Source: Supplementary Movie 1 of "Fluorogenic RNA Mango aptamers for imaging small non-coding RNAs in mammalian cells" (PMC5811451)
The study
The authors select new Mango aptamers, short RNA sequences that make the dye TO1-Biotin fluoresce when they bind it, and test them as tags for imaging small non-coding RNAs in fixed and live human HEK293T cells.

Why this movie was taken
It is part of the live-cell test. Human 5S ribosomal RNA carrying Mango III in an F30 folding scaffold was made in vitro, pre-incubated with TO1-Biotin (2 dye to 1 RNA) and delivered by lipid transfection for about 1 h; cells were then washed and filmed at 37 °C by wide-field microscopy. Yellow is the TO1-Biotin signal. Blue is EBFP2-H2B, a histone label expressed from a plasmid to show the nuclear boundary. Single panel; frames 200 ms apart, 100 frames, clock 00:00 to 00:19 (read as seconds), played at 5 frames per second. Scale bar 10 µm. A control-RNA movie is separate.

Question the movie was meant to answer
Can the tagged RNA be seen in live cells, and if so where is the yellow signal and how does it behave over time?

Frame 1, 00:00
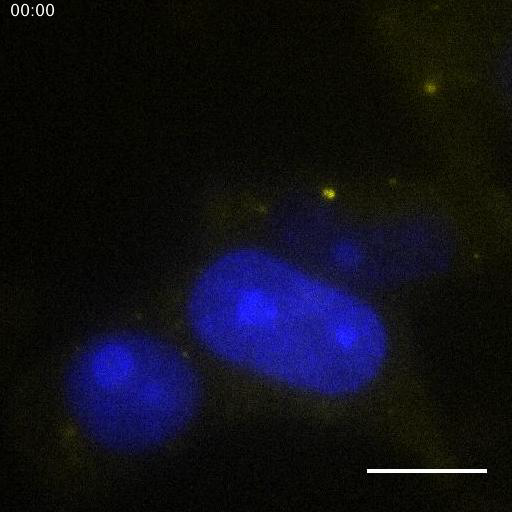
These HEK293T cells have taken up a finished RNA from outside, and the film asks where it goes. Normally, RNA polymerase III makes 5S rRNA in the nucleus; ribosomal proteins L5 and L11 bind it, and it joins the large ribosomal subunit before export to the cytoplasm (PMC10442235). Here the lipid-delivered RNA must run the other way, probably entering by endocytosis, and must escape the vesicle before it can reach those partners. TO1-Biotin fluoresces strongly when held by Mango III, so its signal should report folded, dye-bound RNA. The control-RNA movie, however, shows a similar haze and dim spots, so only foci well above that level point clearly to the tag.

At this moment the clear RNA signal is outside the nuclei: a few TO1-Biotin foci over a weak haze. The brightest, about 1 µm long beside a faintly labelled nucleus, has about five times the contrast of any control spot; the outer focus has about twice, if both movies are displayed alike. The brightest is already elongated, as if two foci lay about 0.45 µm apart. It probably holds many RNAs, in endosomes, lipid complexes or RNA granules. No focus appears in the nuclei. Diffuse signal does cover them, stronger over the H2B-rich patches, but control nuclei show the same, so H2B bleed-through or nonspecific dye is likelier than nucleolar RNA.

The nuclei are smooth-edged and in interphase. Their H2B-rich patches may be nucleoli holding excess histone, as seen with overexpressed H2B in other cell lines (PMC6165600).

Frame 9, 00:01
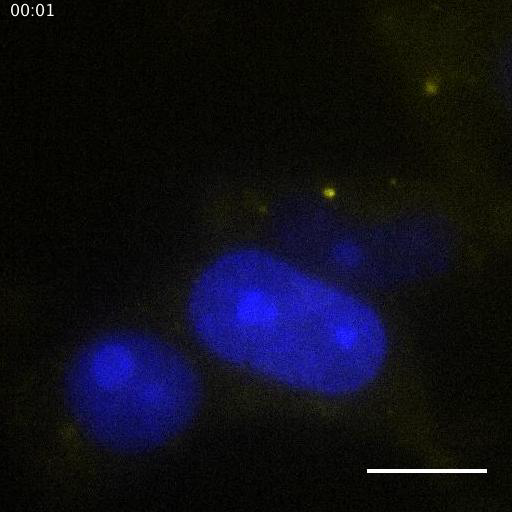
The brightest RNA-rich foci are held nearly in place. Over just under two seconds, the one beside the faintly labelled nucleus and the one farther out in the neighbouring cytoplasm each shift by no more than about 0.1 µm, close to measurement noise. A free RNA of this size should cross micrometres in that time, and motor-driven cargo often moves about 1 µm per second. The RNA here is therefore probably packed in something large, tethered or crowded by cytoplasm. A docked endosome, a trapped lipid complex and an RNA granule all still fit.

The small particles behave differently. Three of the faintest foci, two between the two strongly labelled nuclei and one beyond the faint nucleus, lose most of their signal, while the haze and the larger foci dim only by roughly a tenth. General TO1-Biotin bleaching explains the small loss but not the large one. These particles probably left the focal plane, or carried so few dyes that losing some removed most of the signal. The one beyond the faint nucleus also shifts about 0.4 µm as it fades, so it is more mobile than the large foci. None of this is evidence of RNA decay.

The nuclei and their H2B-rich patches are unchanged, and no RNA focus appears inside them.

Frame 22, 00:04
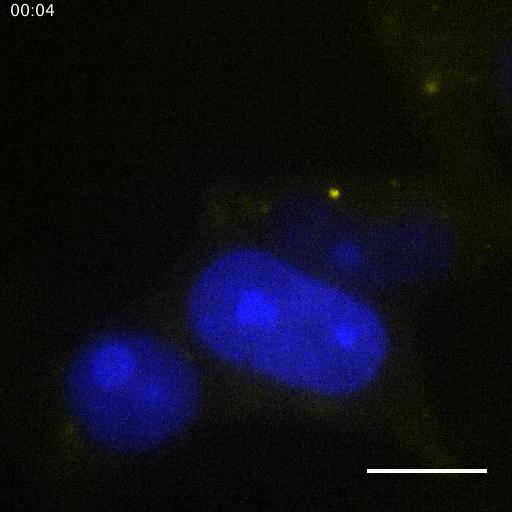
The brightest RNA-rich focus is not firmly anchored. After barely moving at first, it shifts 0.3 to 0.4 µm along the edge of the faintly labelled nucleus over a little under two seconds. The nuclei stay put, the outer focus does not move and the two dimmer perinuclear foci shift only about 0.1 to 0.15 µm, so this is not whole-cell or stage drift.

One short step cannot separate a brief motor pull on an endosome from jostling of a granule or lipid complex in crowded cytoplasm. At roughly 0.2 µm per second it is slower than typical sustained motor runs.

The focus also turns from elongated to compact while staying bright. Both of its ends move in the same direction, and their apparent spacing shrinks from about 0.4 to about 0.33 µm, so it probably travels as one unit that tilts toward the line of sight; two foci moving closer together, or a focus change, could look the same.

A small focus becomes detectable from about 00:03, between 1.5 and 2 µm from where the one beyond the faint nucleus was lost. It may be the same particle back in focus or a different one; its path between the two places is not seen. The outer focus fades slightly, as expected from bleaching. The nuclei still show no RNA focus.

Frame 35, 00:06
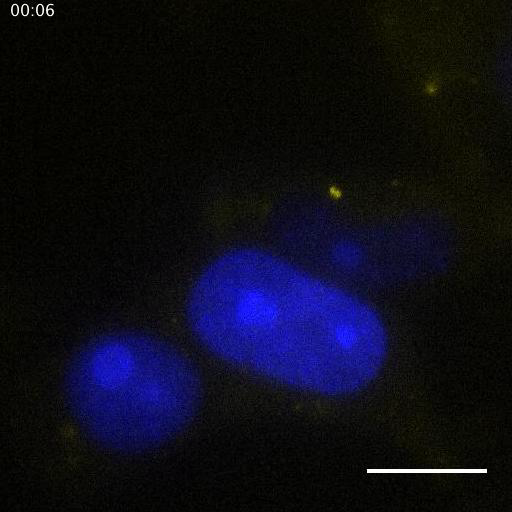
The brightest RNA-rich focus does not continue its earlier step, so no sustained motor run follows. Over about two and a half seconds it shifts only about 0.1 µm beside the faintly labelled nucleus, as expected for a large body that is tethered, or confined by crowded cytoplasm and jostled within it.

Its shape changes more than its position. It stays compact for about the first second, then becomes elongated and two-lobed, with the lobes about 0.5 µm apart, and remains so. This argues against the possibility that two particles had permanently merged. The published description of this movie speaks of two adjacent foci, which fits two RNA-loaded particles side by side that had been lined up along the view and have now swung into the image plane. A single lumpy body turning would look the same, and a slight focus change could contribute.

Smaller particles move more. The one beyond the faint nucleus creeps about 0.6 µm in just over a second, then is lost before 00:06, and another comes into view about 1.5 µm off the far side of the large nucleus at about 00:06. A particle drifting through the focal plane would give both. The outer focus stays in place with little change, while one faint perinuclear focus loses about half its signal. No RNA focus appears in the nuclei.

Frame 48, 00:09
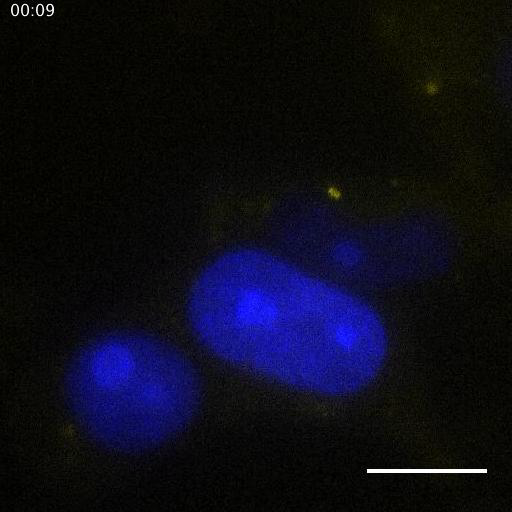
The brightest RNA-rich body is now in a quiet phase, held in both position and orientation. Over about 2.5 seconds it shifts only about 0.1 µm beside the faintly labelled nucleus, and it stays two-lobed along the same axis. An unattached body of this size would probably turn noticeably in watery fluid, so tethering or tight crowding is more likely. The steady pairing suggests two RNA-loaded particles held together, or one lumpy body. Docked endosomes, a lipid complex and joined granules all remain possible. With the earlier step, this makes its movement intermittent: a brief shift, then confinement.

The outer focus also stays in place, and a faint focus near the brightest one persists, so little of the detectable RNA is being redistributed on this timescale. The bright focus dims slightly, which fits continued TO1-Biotin bleaching. No RNA focus appears in the nuclei, and their H2B pattern is unchanged.

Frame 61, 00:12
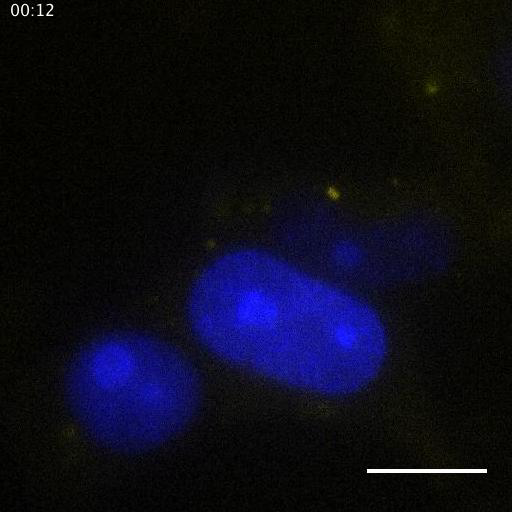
A previously undetected RNA-rich particle becomes visible in the cytoplasm, about 1.5 µm from one end of the large, strongly labelled nucleus. It brightens and sharpens over roughly the last second, and it is already creeping as it does so, by about 0.3 µm. The simplest explanation is that a loaded endosome, lipid complex or granule moved obliquely into focus from above or below. New RNA clustering or new dye binding at that spot is possible but less likely this quickly. Its appearance also shows that bleaching alone does not set which foci are visible, so some earlier disappearances may likewise have been movement out of focus.

The brightest body remains confined, shifting only about 0.1 µm, and its two lobes come slightly closer together in the image. The outer focus holds its place. Neither shows a burst or spreading signal that would suggest RNA release. The new focus lies outside the nucleus, and no focus is detectable within any nucleus.

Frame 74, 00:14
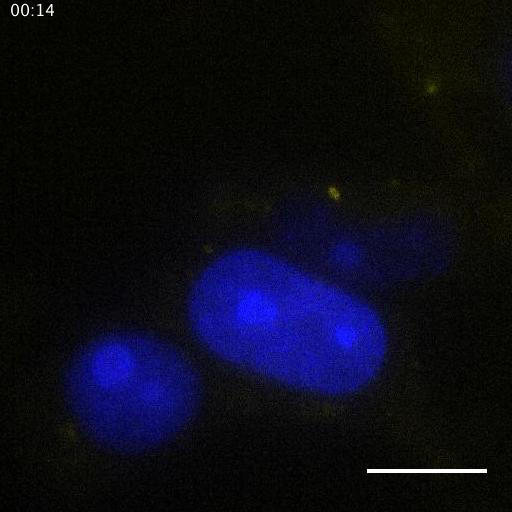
The RNA-rich particle that recently came into focus beside the large, strongly labelled nucleus is not firmly tethered. It creeps about 0.5 µm roughly along the nuclear edge, mostly in the first one to one and a half seconds, then slows. The nucleus stays put, and the brightest RNA body shifts only about 0.1 µm, so this is local movement rather than cell drift. At roughly 0.3 µm per second, a short, slow pull on an endosome is possible, but so is a lipid complex or granule carried by local cytoplasmic movement. The particle remains more than 1 µm outside the nucleus, so its path does not show nuclear entry.

The brightest body keeps its place and stays two-lobed, its lobes about 0.5 µm apart, while its long axis turns slowly by about 10 degrees. It can therefore rotate a little where it sits, which suits loose confinement better than a rigid anchor. The creeping particle brightens briefly, then loses about a third of its peak signal, faster than the haze dims, so defocus or loss of a few dyes probably adds to general bleaching. No signal spreads from it, although dilute released RNA could go undetected.

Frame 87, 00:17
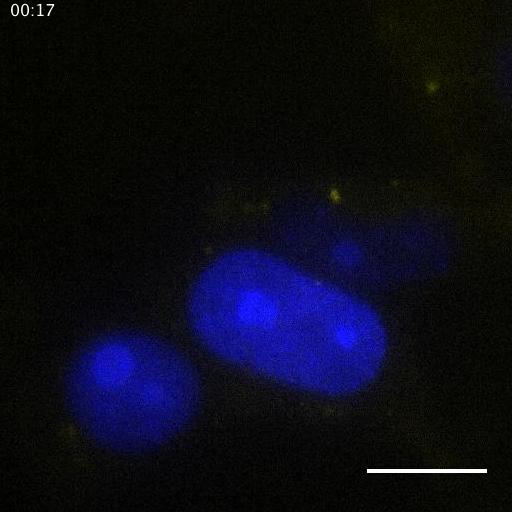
A small RNA-bearing particle becomes detectable at the rim of the large, strongly labelled nucleus, on the side facing the faint nucleus. It emerges at about 00:16, sharpens as it brightens, and creeps about 0.15 µm along the rim in the next second, so it is slow but not fixed. This is the first focus to overlap a strongly labelled nucleus in the image, but wide-field imaging cannot tell the nuclear envelope from cytoplasm just above or below it. An endosome, lipid complex or granule drifting into focus is the simplest reading. RNA held at a nuclear pore is possible, but crossings take only tens of milliseconds even for a large ribosomal subunit leaving the nucleus (PMC8551241), and no inward movement is seen, so import is not shown.

The brightest body shifts only about 0.15 µm and dims slightly, still confined, while its two-lobed axis turns by about another 10 degrees. The particle that crept earlier has now nearly stopped, so that movement was also brief. Faint foci beside the faint nucleus become clearer while others dim, which supports focus changes alongside bleaching.

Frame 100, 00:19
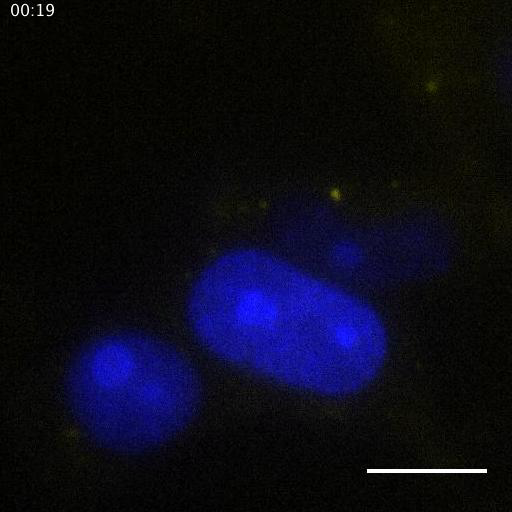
The RNA-bearing particle at the rim of the large, strongly labelled nucleus does not stay detectable. It goes on creeping along the rim, blurs, and is lost by about 00:18, after roughly two seconds in view and about 0.3 µm of travel. No focus moves inward or appears inside the nucleus, so a small particle drifting through the focal plane is most likely. Bleaching or import of a now undetectably dim RNA cannot be excluded.

The brightest body shifts only about 0.1 µm and is still the brightest, though at about half its starting signal. The outer focus holds its place while dimming. The particle that crept earlier is dim but still visible, and it creeps again, by about 0.3 µm, ending a little under 1 µm from the nuclear edge. A further faint focus becomes visible about 1 µm from the same end of the nucleus, and one beside the faint nucleus brightens, so particles still enter focus as others leave.

Over about 19 seconds, the detectable RNA is thus mostly in cytoplasmic foci: the large ones confined, the small ones making slow creeps and passing in and out of view. No nucleolar delivery is seen. Endosomes, lipid complexes and granules remain unresolved without a vesicle or granule marker. The control movie supports the brightest foci as Mango signal, but not the dimmest ones.

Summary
These HEK293T cells hold a lipid-delivered 5S rRNA that must escape its uptake compartment before it can meet L5, L11 or the nucleolus. TO1-Biotin should report folded Mango III RNA. At 00:00 the signal is a few cytoplasmic foci over a weak haze; the brightest lies beside the faintly labelled nucleus, looks like two adjacent foci and probably holds many RNAs. That body moves about 0.4 µm between about 00:02 and 00:05, becoming compact, then stays confined and two-lobed (about 0.5 µm apart) from about 00:06 while its axis slowly turns; it ends about 0.5 µm from its start. The outer focus holds its place throughout. Small particles are livelier: several fade within two seconds, one beyond the faint nucleus creeps about 0.6 µm between 00:04 and 00:06, one appears beside the large nucleus at about 00:12, creeps about 0.5 µm by 00:14 and is still dimly visible at 00:19, and one crosses that nucleus's rim from about 00:16 to 00:18. The brightest body and the haze lose about half their signal. Control haze also dims, so bleaching is the likely cause; reappearing foci point to focus changes too. Nuclei stay in interphase, with no RNA focus detected inside. Tethering or crowding probably dominates, but endosomes, lipid complexes and granules remain unresolved.

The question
The movie answers this partly. Tagged RNA is seen in live cells as discrete foci, best at 00:00, 00:04 and 00:09 and still present at 00:19. The foci are mainly cytoplasmic, often near nuclei. The large ones are confined over 19 seconds; the authors' wider view of the same cells (Supplementary Movie 3) tracks the brightest body as slow localized diffusion, alongside static and fast directed foci. Against the control-RNA movie, the brightest focus has about five times, and the outer focus about twice, the contrast of any control spot, so these probably report the tag, assuming similar display scaling. The haze and the dimmest foci are within or close to control level and cannot be assigned to the RNA. Diffuse signal over nuclei follows H2B in both movies, so it is not evidence of nuclear RNA. The rim focus does not show import. The movie cannot show whether the RNA is free of vesicles; in another lipid-nanoparticle system, only a small fraction of RNA leaves even damaged endosomes (PMC12217163).

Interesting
1. The brightest body is elongated at 00:00, compact at 00:04 and two-lobed from 00:06, and its axis then turns about 25 degrees between about 00:11 and 00:17. It is probably two docked RNA-loaded particles tilting and turning together, or one uneven body. Shape change: fairly sure; cause: unsure, since focus could contribute. Fast 3D imaging with Rab5, Rab7, LAMP1, G3BP1 and DCP1A markers and labelled lipid would separate the options.

2. Slow creeps of about 0.2 to 0.5 µm per second interrupt confinement, fastest in a small particle, possibly weak motor pulls or cytoplasmic jostling. Movement: fairly sure; motor involvement: low confidence. Track many particles in 3D, with and without nocodazole or dynein inhibition.

3. Nuclei contain bright H2B patches, two in each strongly labelled nucleus, stable for 19 seconds. They may be nucleoli storing excess histone, as overexpressed H2B does in other cell lines (PMC6165600), or dense chromatin. Patches: sure; identity: uncertain. The TO1-Biotin channel is also slightly raised there, in the control too, so bleed-through must be measured before any nucleolar RNA is claimed. Fibrillarin or NPM1 co-labelling, graded H2B expression and H2B-only cells would test this.

